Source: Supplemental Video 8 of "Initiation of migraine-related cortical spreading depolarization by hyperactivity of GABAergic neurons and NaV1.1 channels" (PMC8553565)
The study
The authors use acute mouse brain slices, live mice and a computational model to ask how cortical spreading depression (CSD, a slowly moving wave of intense depolarization linked to migraine aura) starts, and what neuronal activity and extracellular potassium contribute.

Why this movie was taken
It tests a local, moderate rise in potassium. A solution with 12 mM KCl is delivered from a pipette onto neocortex with a picopump (3 PSI, long-lasting application); the classical puff uses 130 mM. The slice is filmed as raw intrinsic optical images in transmitted light: there is no fluorescent marker, and grey level reflects changes in how the tissue transmits light. Single panel; labels mark the KCl pipette (left) and the extracellular recording pipette (centre). A "Perfusion" label marks KCl application. The mouse genotype is not stated for this movie. The clock is min:sec, 00:00 to 01:28 over 89 frames, so about 1 s per frame (the caption says 5 images/s). Scale bar 250 µm.

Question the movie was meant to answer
Does the optical signal of the tissue change during focal application of 12 mM KCl, and if so when, where and how does the change evolve?

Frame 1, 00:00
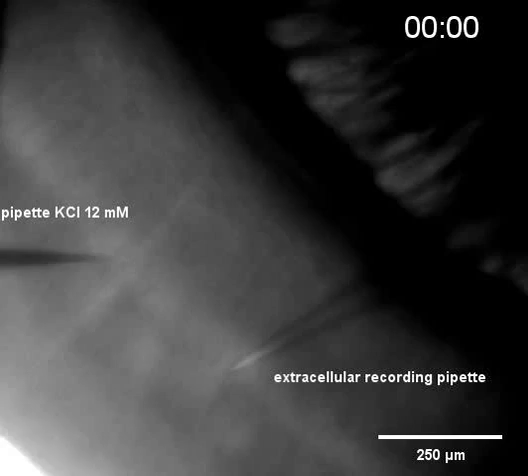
This is a living slice of mouse neocortex, where excitatory pyramidal cells, inhibitory interneurons and astrocytes share a narrow extracellular space. The dark band is probably myelin-rich white matter, which scatters light, with striatum showing between fibre bundles beyond it. The bright corner opposite is probably bath beyond the pia, so the grey tissue between would be cortex in depth.

At rest, the Na+/K+-ATPase and astrocytic uptake typically hold extracellular potassium near 3 mM. Raising it depolarizes neurons. If firing and depolarization release potassium faster than it is cleared, the loop can become regenerative: ion gradients collapse, cells swell, and the depolarization spreads at a few millimetres per minute as CSD. Swelling and changes in cell structure alter light scattering, so transmitted light can report the wave without a dye, though it does not measure potassium or voltage.

The experiment asks whether a sustained 12 mM source, far milder than the classical 130 mM puff, can start this process. The recording pipette tip lies roughly 330 µm from the KCl tip, placed to detect spread.

No "Perfusion" label is present, and no bright or dark front surrounds the KCl tip. This frame therefore serves as the baseline; the uneven grey reflects tissue structure and illumination, and one frame cannot show whether the neurons are silent.

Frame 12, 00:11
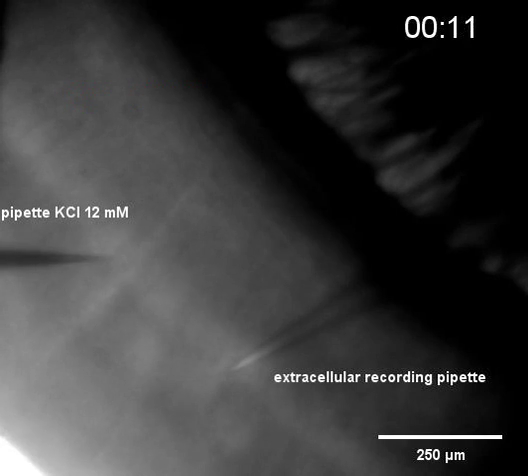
The cortex stays at its pre-stimulus baseline for these 11 seconds. No "Perfusion" label has appeared, and the tissue around the KCl tip, along the path to the recording pipette and toward the white matter keeps the same pattern of light transmission. Any slight overall dimming is diffuse rather than centred on the tip, so lamp or slow slice drift explains it better than a cellular response.

The quiet is informative. At the roughly 3 mm/min typical of CSD in other work, a wave would cover about 550 µm in this time, enough to pass from the KCl tip to the recording tip, and none did. The slice is therefore not depolarizing spontaneously, and neither the inserted pipettes nor any KCl leak has triggered a visible wave. Pumps and astrocytes are probably keeping potassium in check, though ordinary firing could continue without changing light transmission this much.

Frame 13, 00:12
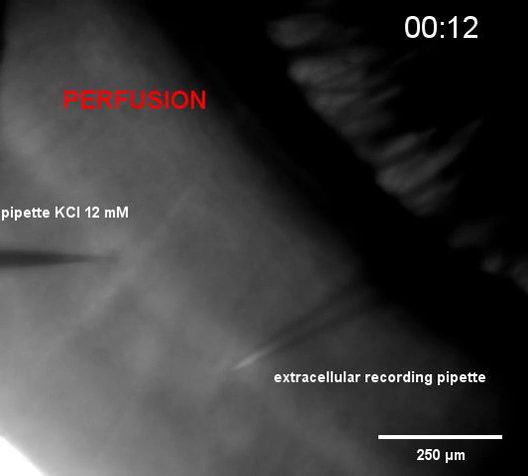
The cortex next to the KCl pipette now enters the stimulus phase: the "Perfusion" label marks the start of the 12 mM application, and any potassium response should begin in the neurons and astrocytes nearest the tip. Raising extracellular potassium from about 3 to 12 mM would shift the potassium equilibrium potential by some 35 mV in the positive direction. That is an upper limit here, since dilution, Na+/K+-ATPase activity and astrocytic uptake all lower the dose. Nearby neurons probably begin to depolarize and may fire more, but this image cannot show either.

A faint loss of transmission, about 6%, has appeared right at the tip and nowhere else. Something that starts in the same second as the pressure, and only at the orifice, is best read as the first solution leaving the pipette rather than as cell swelling. No bright or dark front extends toward the recording pipette. Within a second, diffusion alone would carry potassium only tens of micrometres, so the absence of a visible wave does not yet show that 12 mM is insufficient.

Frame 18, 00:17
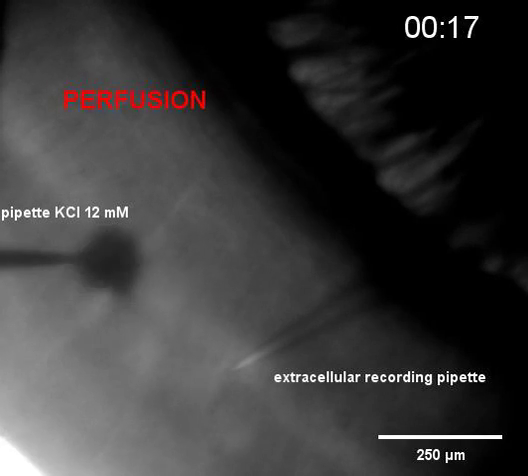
The tissue around the KCl tip is now receiving the solution, and the dark patch is the injectate far more than a cellular response. It grows steadily from the tip to about 130 µm across, its edge advancing roughly 0.7 mm/min, well below the 2–5 mm/min typical of CSD. The KCl pipette itself looks dark while the recording pipette does not, as expected for a solution carrying dye; in a later slice study by this group the KCl for puffs contained 0.1% Fast Green (PMC12136302). A local loss of transmission from cell swelling or altered structure cannot be excluded beneath it.

Cells in this zone probably depolarize as potassium rises, and smaller, faster-diffusing ions may already extend past the dark margin. Beyond it, the cortex keeps its baseline pattern, including the roughly 265 µm to the recording tip. No self-propagating wave is visible yet, so any depolarization is either still local or too weak to change transmission.

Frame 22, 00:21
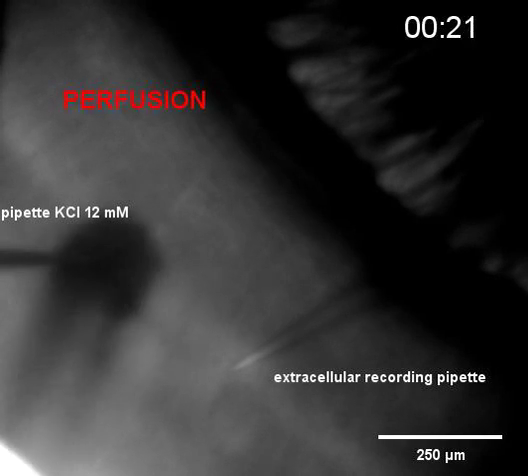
The cortex around the tip is still being loaded with KCl solution, and part of the injectate now seems to escape toward the pia. The dense zone widens to about 200 µm, yet its edge toward the white matter still advances at only about 0.6 mm/min, with no acceleration that would suggest regenerative depolarization. From about 00:18, faint streaks leave its pial side and lengthen by roughly 200 µm within a few seconds.

That speed reaches the CSD range, but the shape argues against CSD: a wave should recruit neighbouring cells in a broad, coherent front, whereas these are diffuse, one-sided strands with paler tissue between them. Dyed solution carried by bath flow over the slice is the likelier cause, so the dark area probably overstates how much tissue receives high potassium.

Cells near the tip are probably depolarizing while pumps and astrocytes remove some potassium. The cortex near the recording tip, about 220 µm beyond the dense edge, shows no clear change, so no propagating wave is visible.

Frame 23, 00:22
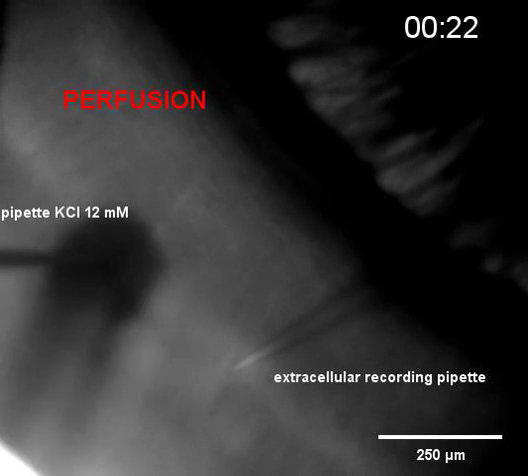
The cortex around the tip is still taking up the KCl solution passively, with no sign that its cells have begun to drive their own spread. The dense zone's edge toward the white matter moves only about 5 µm in this second, slower than before. The pia-side streaks darken and lengthen slightly. They run obliquely to the pia-to-white-matter axis along which apical dendrites normally align, which fits bath flow better than spread along cells.

Near the tip, neurons are probably depolarizing as the exposed volume grows. A 12 mM source cannot by itself lift potassium above 12 mM, whereas a model of a well-oxygenated slice needs roughly 20 mM across a 200 µm region to ignite (PMC9410770). If that holds here, the cells would have to supply the rest themselves. Ignition may therefore depend on whether a large enough group of neurons releases potassium faster than pumps and astrocytes clear it. A pale patch beside the streaks was already present, so it is not convincing as a new response, and the tissue at the recording tip is unchanged.

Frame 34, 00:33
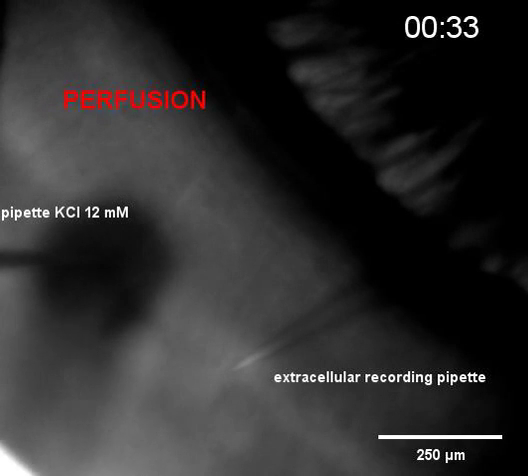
The cortex around the tip remains in a local loading phase, 21 s into the application, and its cells have not visibly launched a self-propagating wave. The dense zone's edge toward the white matter advances only about 25 µm in 11 s, roughly 0.1 mm/min, so spread has slowed sharply from the earlier 0.6 mm/min. This fits injected solution whose outflow is increasingly balanced by diffusion and escape; a regenerative depolarization would keep recruiting neighbours at a roughly steady speed.

The zone's margin softens, and the pia-side streaks blend into a broader haze, as expected if solution is mixing and spreading. Early cell swelling could add to the blurred margin, but the dark injectate would mask it.

Inside this zone, longer exposure is probably depolarizing neurons further while pumps and astrocytes resist the load. The tissue at the recording tip, still about 200 µm beyond the dense margin, keeps its baseline pattern. Ignition may be delayed or hidden under the injectate, so failure cannot yet be concluded.

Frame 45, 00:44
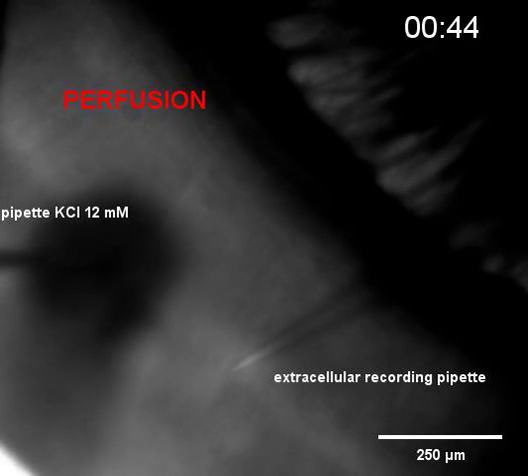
The cortex still absorbs the 12 mM load locally, and 32 s into the application no self-propagating depolarization has visibly left the exposed zone. Its edge toward the white matter moves only about 20–25 µm in 11 s, roughly 0.1 mm/min and still far below CSD speed. The core and pia-side haze become denser with little outward spread, which fits continued delivery and mixing of probably dyed solution, although swelling could add to the darkening there.

Concealment is now a weaker explanation: at about 3 mm/min, a wave starting near the tip would clear the dense margin in roughly 3–4 s, so one ignited before about 00:40 should already show beyond it. The tissue at the recording tip keeps its baseline transmission. Potassium probably diffuses ahead of the dye, but pumps, astrocytes and dilution weaken it, so neurons at the fringe may be depolarized below ignition threshold. Later ignition remains possible.

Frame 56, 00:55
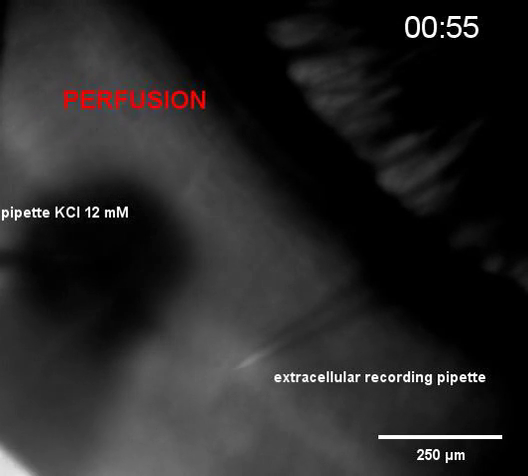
The cortex is still in the loading phase: 43 s into the application, no self-propagating wave has visibly left the exposed zone. The dense zone gains only about 20–25 µm toward the white matter in 11 s, roughly 0.1 mm/min, while its core and pia-side haze darken steadily, with a brief surge of darker solution through the haze near 00:52. Even the bath beyond the pia has dimmed, which shows that part of the solution leaves the tissue and flows over the slice rather than passing from cell to cell. The core is now nearly black, so a cellular signal there would be hard to read.

Inside it, excitatory and inhibitory neurons are probably depolarized, and either firing and adding their own potassium or partly silenced by sodium-channel inactivation. CSD needs a critical volume of tissue depolarized together, so the widening zone probably brings the cortex closer to ignition, and an event just starting beneath the solution would not yet show. The tissue at the recording tip, roughly 160 µm beyond the margin, shows no front.

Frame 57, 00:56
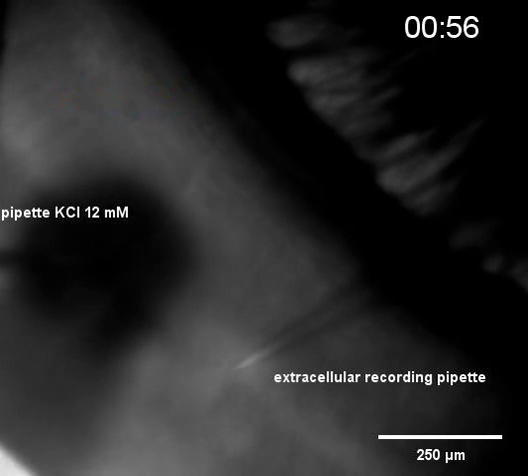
The cortex on the pial side of the KCl tip shows its first abrupt change: within one second a patch about 180 µm across, centred roughly 160 µm toward the pia, transmits more light, by up to about 14%. The "Perfusion" label disappears in the same second, after about 44 s, and the protocol was to apply KCl until CSD was induced, so the experimenter evidently judged that a wave had begun.

Two processes could brighten this patch. Neurons and astrocytes there may have reached ignition, with collapsing ion gradients and swelling raising transmission; the spot lies where outflow has bathed a broad area of more superficial cortex and the solution is thin enough to see through. Alternatively, dyed solution may simply clear from the haze once pressure stops. Clearing should follow the flow toward the pia and fade at the edge of the haze, whereas CSD should widen in all directions and continue into cortex that the solution never darkened. The core and its edge toward the white matter have not lightened, and the tissue at the recording tip is unchanged.

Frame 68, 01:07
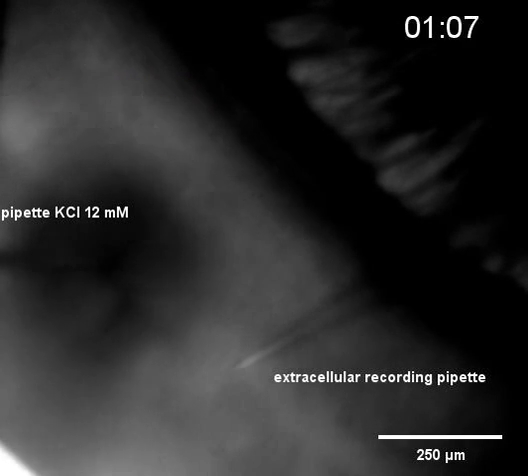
A CSD now sweeps the cortex. A brightening front leaves the exposed zone on its pial and recording-pipette sides near 00:58–01:00, passes the recording tip at about 01:00–01:01, and by 01:07 forms a broad, nearly circular arc about 540 µm in radius that reaches deep layers and the cortex on the opposite flank. It advances at about 2.0–2.2 mm/min and stays coherent through tissue the solution never darkened, which washout cannot produce. Its speed matches the 2.1–2.4 mm/min of KCl-evoked waves in other slices (PMC12136302).

The arc is centred not on the KCl tip but roughly 160 µm toward the pia, close to the patch that brightened at 00:56, so ignition probably occurred in the superficial cortex bathed by the outflow. As each region is recruited, neurons and astrocytes probably lose their ion gradients and swell, raising transmission by about 4% at the recording tip and 13% in deep cortex. Behind the front the cortex already dims again, within about 3–6 s at the recording tip. The striatal bundles change by only a few percent and show no front. Meanwhile, the core and pia-side haze pale, consistent with washout.

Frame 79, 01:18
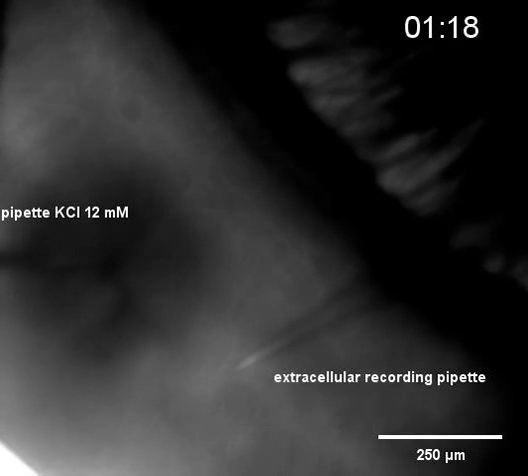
The CSD front travels on through the remaining cortex and meets its anatomical limit at the white matter. Along the flank away from the recording pipette, cortex brightens by about 25% at 01:07–01:10 and the front leaves the imaged area near 01:15; on the other side it reaches deep cortex beyond the recording pipette at about 01:14–01:18. Where it meets the white matter it stops, and the striatal bundles show no advancing front, as expected if myelinated tract offers too few neuronal somata and dendrites to regenerate the wave.

Behind the front, transmission relaxes within seconds: cortex near the white matter falls back slightly below its pre-wave level, while the opposite flank stays brighter than before. Early swelling could account for the rise; later changes in dendrites or organelles, including beading, may raise scattering, although the origin of this phase is debated (PMC3430631). Dimming does not show repolarization, since CSD depolarization in other slices lasts about two minutes at half amplitude (PMC10408042).

The haze clears and the core pales, as expected for washout, yet the dense zone's white-matter edge does not retreat, so solution probably lingers within the tissue.

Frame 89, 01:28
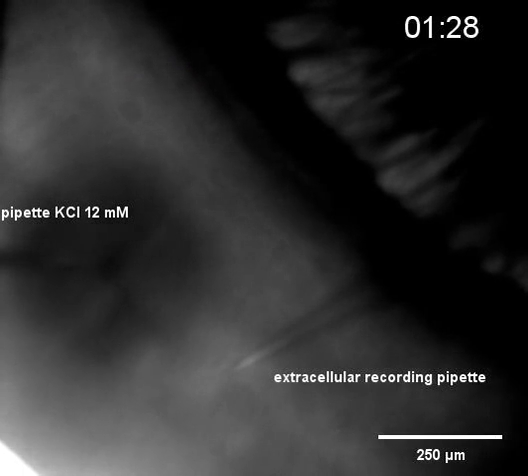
The CSD finishes crossing the imaged cortex: its last visible part runs through the narrow wedge of deep cortex beside the white matter, about 800 µm from the origin, brightens there until about 01:22, and then fades. No second wave follows. Elsewhere the cortex changes by only a few percent over these ten seconds, so the recruited tissue has settled into a slow wake rather than a new response.

Around the KCl tip the core keeps paling, more and more slowly, with no renewed darkening, and its white-matter edge stays about 180 µm from the tip. This fits dyed solution slowly diluting and washing out, with residual solution still masking any cellular signal. Na+/K+-ATPase and astrocytes are probably restoring ion gradients, but neurons may remain depolarized, and transmission has not returned to baseline: the core is far darker than at the start, while some cortex swept by the wave remains brighter.

Overall, 12 mM KCl first loaded a local zone, then, about 44 s after onset, evoked a single CSD that spread radially at about 2 mm/min. The extracellular voltage trace, not shown here, would add the electrical confirmation.

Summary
Cortical neurons depolarize when extracellular potassium rises, while Na+/K+-ATPase and astrocytes remove it. In other work, CSD ignites when a large enough group of cells releases potassium faster than it is cleared, and the resulting swelling and structural changes alter light transmission.

Here the cortex stayed at baseline until 12 mM KCl delivery began at 00:12. A dark zone appeared at the tip within a second and reached about 200 µm across by 00:21. Its white-matter edge then slowed to about 0.1 mm/min, while streaks spread toward the pia and eventually into the bath. This is injectate, very probably dyed, not a wave. At 00:56, as the label vanished, a patch about 160 µm pia-ward of the tip brightened. From 00:58–01:00 a coherent bright front left the zone, passed the recording tip at about 01:00–01:01 and spread as a near-circular arc at about 2.0–2.2 mm/min. It stopped at the white matter, left the opposite flank near 01:15 and faded in the last deep cortex after about 01:22. Cortex partly dimmed in its wake, while the core paled slowly and steadily to the end without returning to baseline.

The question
Yes: the optical signal changes, in two distinct ways. During application, a dark zone grows slowly around the tip and is nearly black by 00:55. Most of this is solution, so it cannot be read as a cellular response, and no propagating change appears beyond it.

The tissue response starts about 44 s after onset, on the pial side of the tip, within the second in which delivery ends. Delivery was continued until CSD was induced, so its end marks the wave rather than the cortex's success in resisting the load. The wave then crosses cortex that the solution never reached. Transmission rises by about 4% at the recording tip, 13% in deep cortex and 25% on the opposite flank, then partly relaxes within seconds. Speed, radial shape and confinement to cortex identify CSD, so a sustained 12 mM source is enough to trigger it. The voltage trace is not shown, and the first moments of ignition are hidden by the injectate.

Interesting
First, ignition took about 44 s, whereas brief 3 M KCl puffs in other slices ignite in about 7 s (PMC10408042). The moderate source may need to recruit a critical volume whose own potassium, and perhaps glutamate acting on NMDA receptors, completes the rise. Confidence is moderate. Potassium-sensitive recording at the origin, with and without NMDA-receptor block, would test it.

Second, the wave centred about 160 µm pia-ward of the tip. Bath flow may have exposed a larger area there, or superficial cortex may be more excitable. Confidence is high for the offset but low for the cause, since the first patch also lies where solution was clearing. Reversing the flow, or applying equimolar NaCl with the same dye, would separate these.

Third, the optical wake differed by place: deep cortex fell slightly below its pre-wave level, while the opposite flank stayed brighter. Layer differences in cell structure could explain this, but so could residual dye and stray light. Confidence is low. Imaging labelled dendrites and astrocytes behind the front, with dye-free solution, would test it.

